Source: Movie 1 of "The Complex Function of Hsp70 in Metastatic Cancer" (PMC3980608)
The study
The authors review what the stress protein Hsp70 does inside and outside cancer cells, including how it moves through the cell and may reach the outside. The movie illustrates the section on Hsp70 trafficking.

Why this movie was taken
To follow Hsp70 together with a lysosomal membrane marker close to the plasma membrane in living cells. Mouse B16 melanoma cells from a stable clone express Hsp70 with an E3 tag. Tagged Hsp70 exposed at the cell surface was labelled with the K4 peptide carrying AlexaFluor488 (green). The cells were also transiently transfected with LAMP-1-mKate, which marks late endosomal/lysosomal membranes (red); overlap looks yellow. Imaging is by TIRF microscopy, which shows only a thin layer next to the coverslip, with 1.4 µM ionomycin added as a stimulus. Single two-colour panel, 31 frames, played at 5 frames per second; the real frame interval, the moment of ionomycin addition relative to the first frame, and the scale of the movie file are not stated.

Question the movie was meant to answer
What happens to the Hsp70 signal and the LAMP-1 signal near the plasma membrane under ionomycin, and how do the two compare over time?

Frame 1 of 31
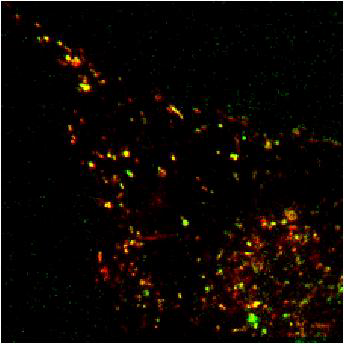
These B16 melanoma cells carry Hsp70 both in the cytosol and, unusually for a chaperone without a classical secretion signal, at the cell surface. The K4 peptide binds the E3 tag from outside and should not cross membranes readily, so labelled Hsp70 inside vesicles was probably internalised after surface labelling. LAMP-1-mKate marks late endosomes and lysosomes, where endocytosed cargo commonly arrives. In many cell types, raised calcium makes lysosomes near the cell cortex fuse with the plasma membrane, releasing their contents and delivering LAMP-1 to the surface. Ionomycin raises cytosolic calcium and so tests whether Hsp70-bearing lysosomes respond this way.

At this moment both markers are mostly confined to discrete puncta within the thin TIRF layer rather than spread evenly along the membrane. Many puncta carry both, consistent with Hsp70 in or on lysosomal organelles, though at this resolution close neighbours could also overlap. The populations are not identical: some spots are Hsp70-rich, while others, including a thin tubule-like structure, show mainly LAMP-1. Organelles crowd one region of the basal cortex, thin out elsewhere, and line a narrow, probably protrusive, margin. Whether ionomycin is already acting is unknown, so this is a starting reference, not a proven resting state.

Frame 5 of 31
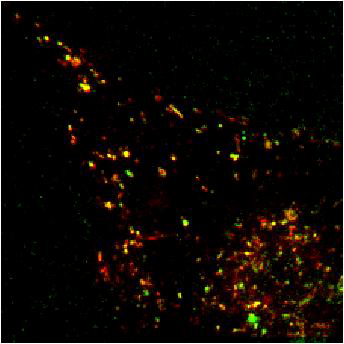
Most of the Hsp70- and LAMP-1-bearing organelles are holding their places at the basal cortex, as if docked or tethered there. The bright double-positive puncta along the narrow margin, the short double-positive rod and the large Hsp70-rich spot in the crowded region all persist almost unmoved. Organelles riding freely on microtubules would probably have wandered more, although the unknown frame interval limits that argument.

The small changes are mainly in weaker LAMP-1 structures. A faint diffuse LAMP-1 patch between the margin and the crowded region gradually fades, and the LAMP-1 tubule looks weaker at its far end by the last frame. These membranes may be moving slightly deeper, out of the evanescent field, or retracting; bleaching is also possible. No punctum clearly flashes and spreads into the surrounding membrane, as fusion delivering LAMP-1 to the surface might look, so no coordinated calcium-triggered exocytosis is evident yet, and the two markers have not clearly diverged.

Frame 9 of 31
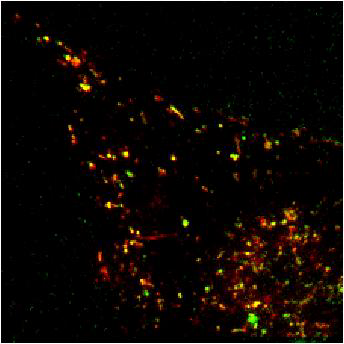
The lysosomal network remains largely anchored at the basal cortex, while a LAMP-1-rich tubule shifts slightly within the TIRF layer. Its far end, dim at the start of this interval, fills in again until the tubule is a more continuous thread from the margin cluster toward the crowded region. That recovery argues against bleaching or lasting retraction. The tip does not advance and the far end only regains about its frame 1 brightness, so the membrane probably settled back toward the coverslip and did not grow. In other cells, kinesins pull such tubules from lysosomes along microtubules. Little Hsp70 is visible along this one, so its membrane and the labelled Hsp70 may be sorted apart, or its Hsp70 is simply too dilute to detect.

A double-positive punctum near the margin extends sideways over frames 6–8 and bridges to a small double-positive neighbour that has been there from the start. A short tubule, or membrane joining the two organelles, would explain this better than a newly arrived vesicle. A few puncta dim, but none clearly bursts and spreads LAMP-1 into the plasma membrane, and the large Hsp70-rich spot persists. Widespread calcium-triggered fusion is still not evident.

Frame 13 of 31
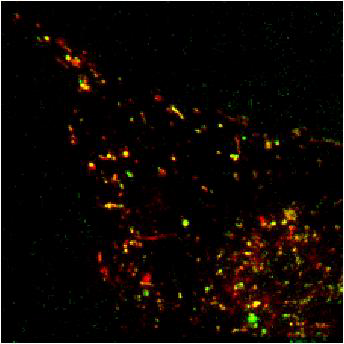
Two organelles lose much of their Hsp70 while LAMP-1 widens at the same places, the clearest divergence of the markers so far. Near the lower margin, a compact double-positive punctum loses much of its Hsp70 between frames 10 and 11. A larger LAMP-1-dominated body takes its place and grows through frame 13, with a weak double-positive band still at its edge. In the protrusion, a second double-positive punctum dims at frame 12 and has lost most of its Hsp70 at frame 13, leaving a diffuse LAMP-1 patch.

Loss and gain coinciding at two separate sites suggest that single organelles discharged cargo, and that their membranes then flattened against, or moved closer to, the plasma membrane. A deeper LAMP-1-rich lysosome docking and displacing the first organelle remains possible. No Hsp70 cloud is caught, so release is not proven; a brief one could fall between frames.

Farther along the margin, the bridged pair persists as a short double-positive rod, so the link is not a passing contact. The long LAMP-1 tubule also remains, still with little Hsp70, and the large Hsp70-rich spot holds. The changes are local and not a synchronous release.

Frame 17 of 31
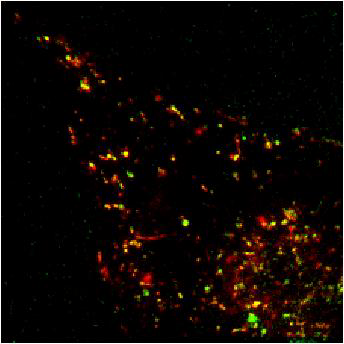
Hsp70 loss paired with a LAMP-1 gain is now recurring at separate organelles along the sparse cortex. One member of a faint double-positive pair, between the vertical tubule and the double-positive rod seen from the start, loses nearly all its Hsp70 in one step at frame 15. LAMP-1 there roughly doubles by frame 17, while its partner stays double-positive. At frame 17 one lobe of a bright double-positive cluster at the foot of the vertical tubule also becomes LAMP-1-dominated; the other lobe stays loaded. Partial or complete emptying, followed by membrane flattening or closer approach, fits both sites. Arrival of separate LAMP-1-rich lysosomes is possible but would have to coincide with each loss. No Hsp70 cloud is caught.

AlexaFluor488 is largely pH-insensitive, so a change in acidity is an unlikely cause of the Hsp70 loss. At the edge of the crowded region, a LAMP-1-rich body enlarges more gradually and a diffuse LAMP-1 patch emerges, which docking from deeper cytoplasm could explain. An Hsp70-rich punctum inside that region dims by only about a fifth. The earlier lower-margin LAMP-1 body persists, and the large Hsp70-rich spot and most double-positive puncta hold, so the divergence remains local.

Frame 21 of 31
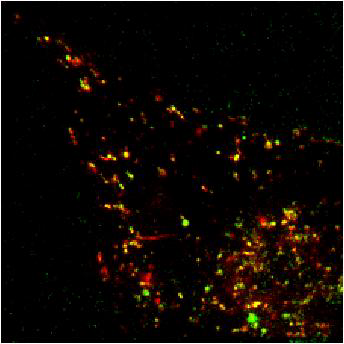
The crowded region gives the first cloud-like Hsp70 signals, each weak and lasting about one frame. At frame 19 Hsp70 haze between its puncta rises roughly threefold, strongest near the double-positive puncta beside the large Hsp70-rich spot, and mostly clears by frame 20. At frame 21 another haze appears elsewhere in the same region. LAMP-1 shows no matching jump, so a focus change is unlikely. Release from organelles at or just above the cortex would explain both, but no source organelle can be picked out in the crowd.

Below the large lower-margin LAMP-1 body, a small double-positive organelle gives a better-resolved candidate for Hsp70 loss. It brightens around frames 19–20, then at frame 21 its place is occupied by a LAMP-1-dominated spot, with a faint double-positive remnant beside it and slight local Hsp70 haze. Brightening before loss is what TIRF would show if a vesicle drew closer to the membrane and released cargo through a pore. Separation of two membranes, or displacement by a LAMP-1-rich neighbour, remains possible.

Elsewhere the large lower-margin body and the long LAMP-1 tubule persist, and the large Hsp70-rich spot holds. LAMP-1 in the crowded region has crept up by about a tenth since frame 1, perhaps as organelles gather near the cortex. Any release is sporadic, not a synchronous cell-wide response.

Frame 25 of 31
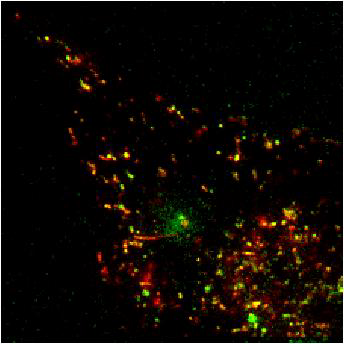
An Hsp70-rich organelle near the free end of the long LAMP-1 tubule abruptly discharges, giving the clearest release-like event so far and the first traceable to one bright source. Through frame 24 it sits compact and nearly unchanged; by frame 25 a broad Hsp70 cloud surrounds it, while a smaller punctum with relatively more LAMP-1 remains. A pH change should not create such a spreading cloud with AlexaFluor488, so labelled Hsp70, or peptide separated from it, has probably escaped through a fusion pore into the narrow space beneath the cell or spread within the plasma membrane. The tubule's far end beside it gains LAMP-1 over frames 22–25 without lengthening, so membrane there may have been moving closer to the cortex.

LAMP-1 shows no matching cloud, which fits transient or incomplete fusion that lets cargo out but keeps the organelle membrane largely together; spread LAMP-1 could also be too dilute to detect. Rupture into the cytosol is another possibility. The LAMP-1-dominated spot from frame 21 persists and strengthens, so that change was no flicker, though release there remains unproven. Other Hsp70-rich organelles hold their signal, with ionomycin a plausible trigger for this abrupt event.

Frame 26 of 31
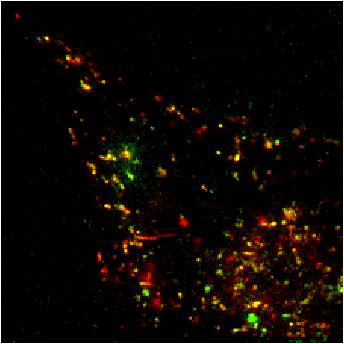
The organelle that discharged near the long tubule has now lost nearly all its labelled Hsp70 but kept its LAMP-1 membrane. Its cloud has gone within one frame, leaving a compact LAMP-1-dominated body with a small double-positive remnant beside it. Such rapid clearance fits soluble Hsp70, or freed peptide, diffusing away better than cargo held in the plasma membrane, though the frame interval is unknown. The intact LAMP-1 body favours transient fusion, in which a pore empties the lumen and reseals, over full collapse. In mouse fibroblasts, most ionophore-triggered lysosomes fuse this way and keep their membrane proteins (PMC439782). Its LAMP-1 signal is about half again as strong as before discharge, so the membrane has probably flattened or moved closer to the coverslip. Leakage into the cytosol is still not excluded.

A second Hsp70 cloud now surrounds the double-positive puncta near the margin. The source is uncertain: the bright punctum at the inner end of a short row of margin puncta, nearer the protrusion than the double-positive rod, has gained LAMP-1 and lies within the cloud, while a smaller Hsp70-rich one below persists. Most other organelles remain loaded, so discharge is sequential and asynchronous.

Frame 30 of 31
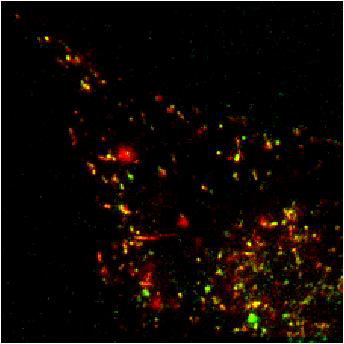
The second release's source is now clear: the organelle at the inner end of the margin row has lost most of its Hsp70 and become a large LAMP-1-dominated body. Its Hsp70 cloud is largely gone by frame 27. Its LAMP-1 signal rises to nearly three times its level before release by frame 28. Its centre then fades slightly while its rim keeps brightening through frame 30, so LAMP-1 is probably spreading slowly from the fusion site into the plasma membrane, or the organelle is flattening onto it. In mouse fibroblasts, full release delivers lysosomal membrane protein that stays near the fusion site (PMC439782). Brightening alone would not dim the centre, although swelling is possible. The Hsp70-rich neighbour remains loaded. The body near the tubule stays more compact, so organelles may differ in how far fusion proceeds.

A weaker third cloud appears around the lower-margin cluster at frame 29 and clears by frame 30. The adjacent Hsp70-rich punctum persists, while the LAMP-1 body first seen at frame 21 brightens, making it a likely source despite its low visible Hsp70.

At frame 30, Hsp70 and LAMP-1 brighten together at the inner end of the double-positive rod. Both had been building there gradually, as if an organelle were drawing closer to the plasma membrane. Most puncta still hold Hsp70.

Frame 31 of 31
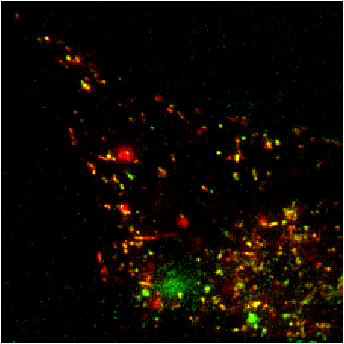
Another Hsp70 release begins as the movie ends: the broadest and brightest Hsp70 cloud so far fills a nearly empty stretch of basal cortex between the lower-margin cluster and the crowded region. Its source is unclear. No bright organelle sat at its centre one frame earlier, and the small double-positive punctum at its edge survives. An organelle could have arrived and fused between frames, or one lying deeper could have leaked into the cytosol. No LAMP-1 body marks the cloud's centre so far.

At the same frame, the inner end of the margin rod, which brightened in both markers one frame earlier, loses part of its Hsp70 while its LAMP-1 strengthens and broadens. Approach followed by partial discharge is the likeliest reading, although no separate Hsp70 cloud surrounds it.

The spent, LAMP-1-dominated bodies persist, and the one at the margin row is still widening at its rim. The large Hsp70-rich spot and most puncta stay loaded. Over the movie, then, Hsp70 leaves in abrupt, scattered bursts while LAMP-1 stays near each site, gaining locally and, at one, slowly spreading. That fits calcium-triggered lysosomal exocytosis of varying completeness, with ionomycin a plausible but untested trigger because no unstimulated comparison is shown.

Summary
Surface-labelled Hsp70 was probably internalised into LAMP-1-bearing late endosomes and lysosomes of these B16 cells; internalised surface Hsp70 is known to reach lysosomes in B16 cells with excess Hsp70 (PMC3531874). Through frames 1–9 most double-positive organelles held their places at the basal cortex, as if tethered. Single organelles then lost Hsp70 while LAMP-1 grew at the same spot: at the lower margin (frame 11), in the protrusion (13), near the rod seen from the start (15), at the foot of the vertical tubule (17) and at the lower margin again (21). Weak Hsp70 hazes crossed the crowded region at frames 19 and 21. Clear clouds followed near the long tubule (25), at the margin row (26), at the lower-margin cluster (29) and in sparse cortex (31), when the end of the margin rod also lost Hsp70 and gained LAMP-1. Most organelles, including the large Hsp70-rich spot, stayed loaded. The cell therefore probably released Hsp70 in scattered bursts, through lysosomal fusion of varying completeness.

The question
The movie answers this partly. The two signals clearly part: Hsp70 leaves individual organelles abruptly, sometimes as a visible short-lived cloud, while LAMP-1 stays near the site and usually strengthens. Frames 24–26 show this near the tubule, and frames 26–31 at the margin row, where LAMP-1 also creeps outward. The divergence is local. Cell-wide, LAMP-1 rose by about a sixth, chiefly in the crowded region, while the protrusion lost nearly a third of its LAMP-1 and over two fifths of its Hsp70, so organelles or the cell's contact with the coverslip also shifted. The movie does not prove that Hsp70 reached the outside, because rupture into the cytosol could also make a cloud. Nor does it show that ionomycin was the cause, since the time of addition and an unstimulated comparison are missing.

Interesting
First, spent organelles gained LAMP-1, and at the margin row the centre dimmed after frame 28 while the rim brightened. This may be slow LAMP-1 spread in the plasma membrane, or flattening; I am moderately confident of spread. The body near the tubule stayed compact. In mouse fibroblasts synaptotagmin VII limits pore expansion and membrane protein spread without being needed to trigger fusion (PMC439782), so its depletion should make LAMP-1 spread more freely. Polarised TIRF with a pH-insensitive cytosolic tag on LAMP-1 would separate shape from pH.

Second, paired Hsp70 loss and LAMP-1 gain began by frame 11, but clear clouds came only from frame 25. Earlier clouds may have fallen between frames, or later discharges carried more Hsp70. The two crowded-region hazes suggest release there too, with low confidence. Faster imaging with a calcium reporter and a known time of ionomycin addition would test this.

Third, the frame 31 cloud had no visible LAMP-1 body at its centre. A different Hsp70 carrier, full collapse, or leakage from a deeper organelle could explain it. Confidence is low from one frame. Longer recording with combined TIRF and epifluorescence, plus a membrane-impermeant quencher of AlexaFluor488, would help.

